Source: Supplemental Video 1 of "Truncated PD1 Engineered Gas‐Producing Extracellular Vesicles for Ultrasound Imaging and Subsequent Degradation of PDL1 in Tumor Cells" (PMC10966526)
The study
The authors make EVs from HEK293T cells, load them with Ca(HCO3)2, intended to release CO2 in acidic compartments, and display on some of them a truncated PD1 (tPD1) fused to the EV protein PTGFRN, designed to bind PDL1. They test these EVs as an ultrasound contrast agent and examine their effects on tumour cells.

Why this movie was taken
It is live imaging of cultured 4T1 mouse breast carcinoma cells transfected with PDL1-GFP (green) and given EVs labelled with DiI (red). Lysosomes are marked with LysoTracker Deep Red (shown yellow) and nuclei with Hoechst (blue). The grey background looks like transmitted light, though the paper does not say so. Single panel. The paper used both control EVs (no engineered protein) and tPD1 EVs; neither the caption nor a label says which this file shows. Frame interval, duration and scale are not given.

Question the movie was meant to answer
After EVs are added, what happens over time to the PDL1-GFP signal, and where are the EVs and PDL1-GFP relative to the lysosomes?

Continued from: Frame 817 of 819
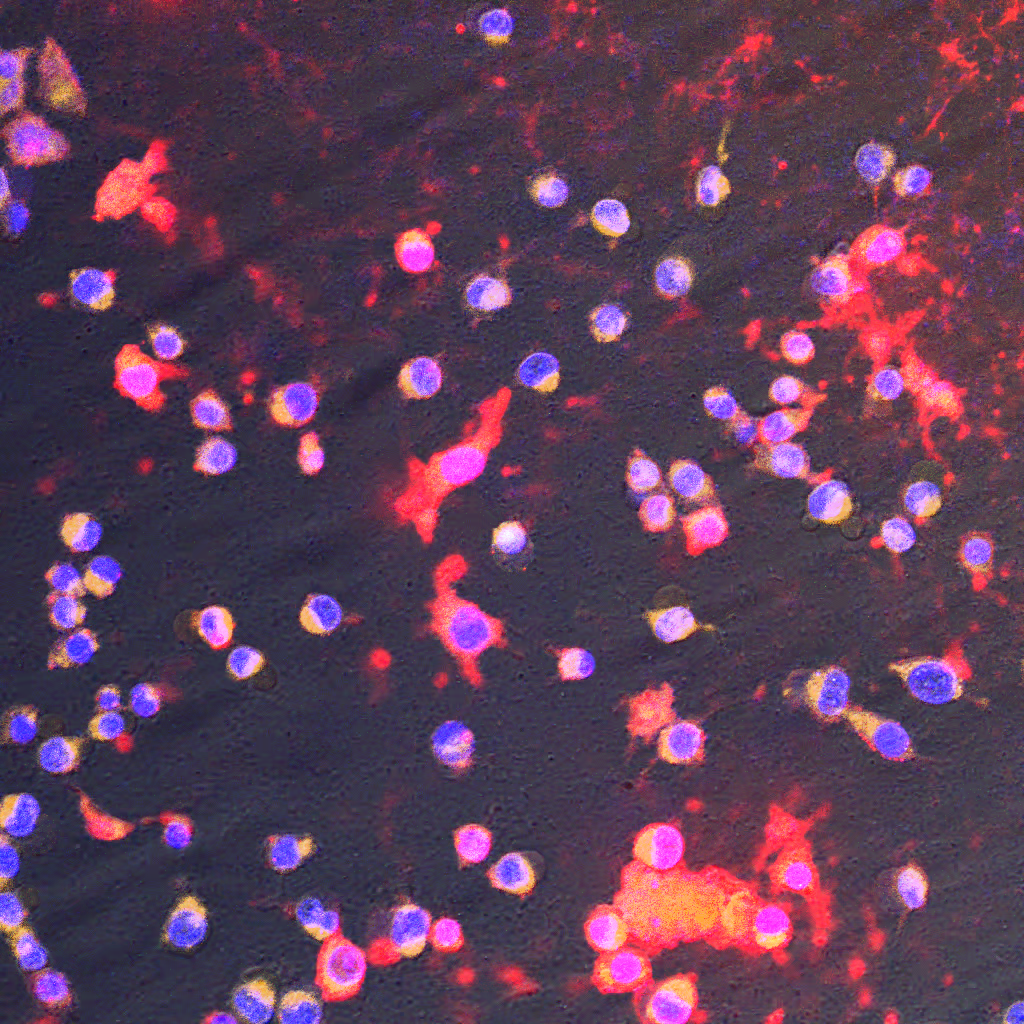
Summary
Tumour cells hold PDL1 at the surface by balancing recycling against lysosomal degradation. PD1-bearing EVs could tip that balance if taken up with PDL1 attached. Here, living 4T1 cells crawled, rounded and regrouped their lysosomes, with movement declining from about frame 255 and almost gone by 431. DiI was mostly in extracellular clumps that touched cells reversibly; a row of DiI spots beside lysosomes at frame 241 was the best uptake candidate, but weakened by 291. One upper-right cell carried a DiI patch from frame 1, gained DiI throughout from about frame 55 and lost its lysosomal pattern from about 155. Other cells touching clumps gained DiI throughout from about frame 351, some only long after contact. Rod-shaped, probably bacterial, bodies multiplied between cells from about frame 130 to 355. The one clear PDL1-GFP cell kept a rim of steady strength to about frame 375. At 431 LysoTracker covered this whole cell, at 471 a GFP-filled bleb emerged, and at 611 most GFP vanished in one time point as the nucleus swelled, most likely through rupture. By frame 817 most cells were static and probably dead, for reasons the movie does not prove.

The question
The movie answers only partly. PDL1-GFP persists at the cell edge (frames 1, 111, 241, 361), fills a bleb (471–605), then disappears suddenly at 611 and does not return (817). GFP overlaps LysoTracker beside the nucleus from frame 1, so overlap alone does not show EV-driven delivery. DiI lies mainly outside cells early; later it overlaps lysosome-rich areas in heavily stained cells, where membrane dye spread is the likelier cause. No large DiI clump stays on the PDL1-GFP cell, but a fragment attached to its edge stains with DiI from about frame 325, with no GFP change for about five time points. One GFP cell, unknown EV type and widespread death leave EV-driven lysosomal degradation of PDL1 neither shown nor excluded.

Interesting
1. Cells can touch DiI clumps for a long time, then stain throughout within a few time points; the cell below the PDL1-GFP cell stained only from about frame 485, and a cell at the bottom only after it had blebbed (771). Membrane damage may therefore gate lipid-dye transfer that mimics EV uptake; lipophilic dyes are known to aggregate and to diffuse into other membranes [PMC7768372]. I am fairly confident of dye transfer, less of the gating. Test with EVs carrying a fluorescent membrane protein, dye-only controls, an impermeant death dye and confocal sections.

2. The bleb was filled with GFP and emptied while its outline remained (605–615). Some GFP may therefore have been soluble, perhaps cleaved from PDL1, so GFP would misreport PDL1. The companion movie shows a similar sudden loss from one heavily blebbing GFP cell (201–211), so dying cells can lose GFP without any visible lysosomal step. Moderate confidence, from two cells. Test by blotting for free GFP, staining surface PDL1 with antibody and scoring only cells that exclude a death dye.

3. Rods multiplied between cells before movement stopped and LysoTracker spread over about half the nuclei (475–505). Nuclei stayed sharp during the rise, so focus does not explain it. The companion movie, with more DiI, showed no such rods in the regions examined and some of its nuclei still moved near its end, so bacterial growth is a good candidate for the death here. It could acidify or deplete the medium independently of EVs; phototoxicity or EV cargo could also contribute. Fairly confident that these are bacteria, moderately that they matter. Test by culturing the medium, 16S PCR, pH measurement, and imaging cells without EVs and unilluminated cells with EVs.

